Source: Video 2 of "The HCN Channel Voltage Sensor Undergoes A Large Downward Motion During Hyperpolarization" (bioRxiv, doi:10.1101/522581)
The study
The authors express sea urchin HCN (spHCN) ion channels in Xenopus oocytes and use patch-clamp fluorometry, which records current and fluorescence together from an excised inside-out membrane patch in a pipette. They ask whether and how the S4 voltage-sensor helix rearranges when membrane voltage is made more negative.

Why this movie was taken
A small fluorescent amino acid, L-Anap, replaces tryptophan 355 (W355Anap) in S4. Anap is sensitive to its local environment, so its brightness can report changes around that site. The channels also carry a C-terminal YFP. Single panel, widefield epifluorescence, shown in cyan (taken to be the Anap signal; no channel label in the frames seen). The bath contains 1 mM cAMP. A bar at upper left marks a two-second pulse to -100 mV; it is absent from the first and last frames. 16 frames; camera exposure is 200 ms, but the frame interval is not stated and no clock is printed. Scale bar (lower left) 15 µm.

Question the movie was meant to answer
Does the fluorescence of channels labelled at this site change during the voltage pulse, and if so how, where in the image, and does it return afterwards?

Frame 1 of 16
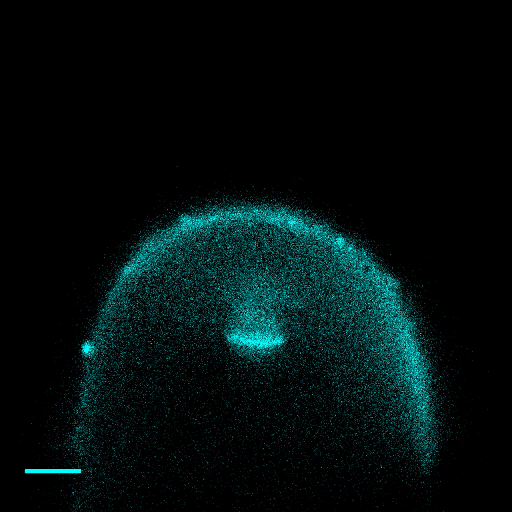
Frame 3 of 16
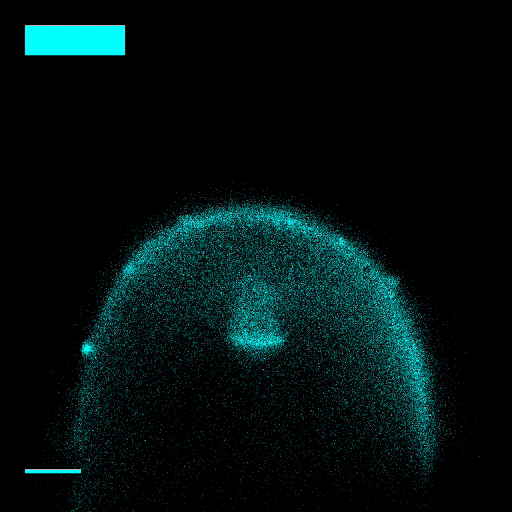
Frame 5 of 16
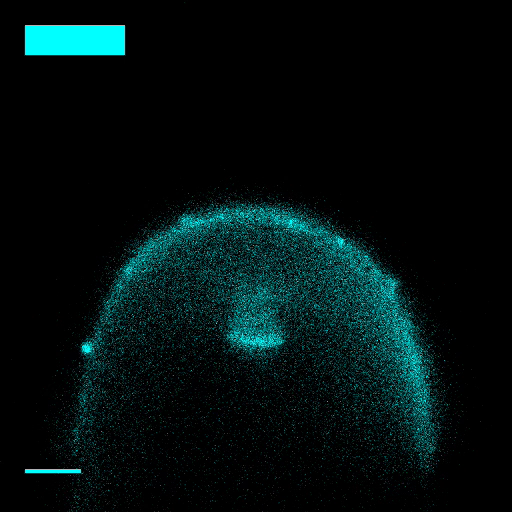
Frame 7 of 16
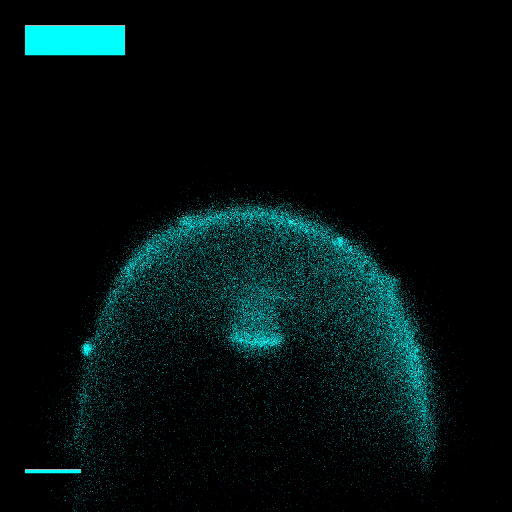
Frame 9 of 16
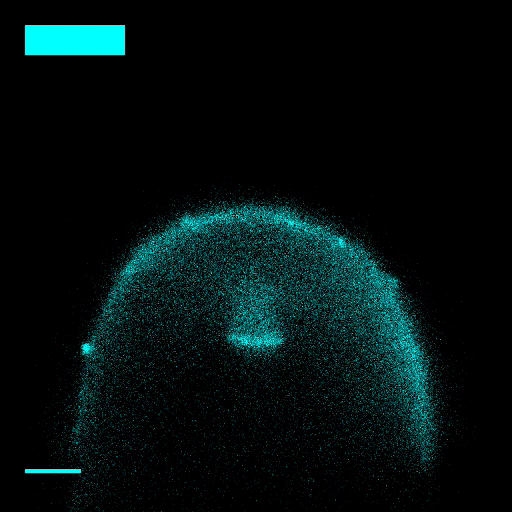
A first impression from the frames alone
Anap at S4 residue 355 dims reversibly by about a fifth at -100 mV, only where the membrane voltage is controlled. Seen: the band weakens from frame 2, is clearly dimmer by frame 3, stays low through frame 11 and brightens again in frames 13-15. The arc only fades slowly. The notes' measurements put the band about 18% down in frame 3 and 25-27% down in frame 11, when the arc is about 8% down. By frames 14-15 both are about 11-12% down, so the patch-specific loss is nearly fully recovered. Established: HCN S4 moves inward on hyperpolarization, and Anap responds to its surroundings. Inference: residue 355 reversibly enters a quenching or more polar environment as S4 rearranges. Brightness alone does not give direction, distance or mechanism.

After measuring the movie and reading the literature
Labelled voltage sensor dims during a voltage pulse
A fluorescent tag on the voltage-sensing helix of a sea urchin ion channel dims by about 14% while this one membrane patch is held at -100 mV and brightens again afterwards, which is the result the source paper itself reports.

Three tests that would settle the cause cannot be run on this movie: YFP in the same patch, brightness against voltage for residue 355, and a patch whose voltage sensors cannot move. The paper does not show them for 355 either. What follows is one patch and one pulse.

When this patch is stepped to -100 mV, Anap at residue 355 loses light and regains it afterwards. Relative to the surrounding arc, which only bleaches, the band is dimmer in all 10 late pulse frames than in all 5 other usable frames, and no other ten-frame window gives as deep a drop. The loss is about 13-15%, approximate because the background was clipped to black. Frames 14-15 are back within 1-3% of the start.

Some measurements went against the first reading. The dimming fades gradually up the membrane sleeve, so it is not strictly confined to the band. The patch also appears to shift by about 0.3 px towards the tip during the pulse. Allowing for that shift leaves the dimming at 14%, and shift or blur alone fits much worse. Frame 16, which looks like full recovery, is a copy of frame 1; the first reader rightly used frames 13-15.

The companion movie, one patch with Anap at residue 346, brightens on 3 of 3 pulses while its arc does not follow. Opposite signs at two S4 sites argue against a lamp change or a generic movement.

The best explanation is the authors': S4 rearranges and the surroundings of Anap change. An S1 site hardly responds and YFP is flat in the 346 construct. 'More polar environment' is not shown: free Anap is dimmer and strongly red-shifted in buffer, but the peak at 355 barely moves. Nor does dimming mean approach to the HCN domain, since that distance changes by only 0.8 A. 'Lower quantum yield' is the safe phrase; any quencher is unidentified, and a site-specific electrochromic contribution is not excluded.

None of this is new. The text states the W355Anap decrease and cites this video, and Fig 1g,h plot it. A later paper uses the same construct for distance measurements, and quenching of Anap in a moving S4 by an aromatic is described for Hv1. The first reader correctly saw the intended result of the experiment. What I add is technical: the repeated last frame, the graded sleeve and the small shift.

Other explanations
1. Bleaching: explains the arc's fade and the residual loss, not the recovery in frames 13-15; rejected as main cause. 2. Patch movement or defocus: a small shift of about 0.3 px does accompany the pulse. Shift alone or blur alone fits pulse frames 3-7 times worse than gain (summed squares about 12,600-24,800 and 12,800-25,500, against 2,400-5,500), and light in a wide box also falls (-13.6 +/- 1.9%; control frames sd 2.2%). Out-of-focus loss beyond the box is not excluded without YFP: about 5%. 3. Electrochromic effect on Anap without S4 motion: sign differs between sites and W218 does not respond, but a site-specific effect at 355 is not tested: about 5%. 4. Lamp or display change: arc does not follow the pulse; rejected. 5. Polarity versus contact quenching: undecided; both belong to the leading explanation.

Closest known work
Source preprint 10.1101/522581 (passages and all figures): same construct, movie and result; nothing biological is left as new. PMC8121817 (opened, passages): same group, same spHCN-W355Anap construct as FRET donor, and S346Anap brightening; the passages read do not mention W355 dimming by itself. PMC9925047 (opened, passages): Anap in Hv1 S4 quenched by an S2 aromatic, no spectral shift; different channel, and brightening on depolarization. PMC10584925 (opened, passages): refers to S346Anap and uses the equivalent HCN4 site, by lifetime imaging.

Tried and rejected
Bleaching, lamp drift and saturation as sole causes; shift-only and blur-only models; strict confinement to the band; frame 16 as evidence of recovery. My first draft gave the band minimum as frame 11 (it is frame 10) and said the band moved no more than 0.2 px (a check finds about 0.3 px on average, up to 0.56 px); both are corrected.

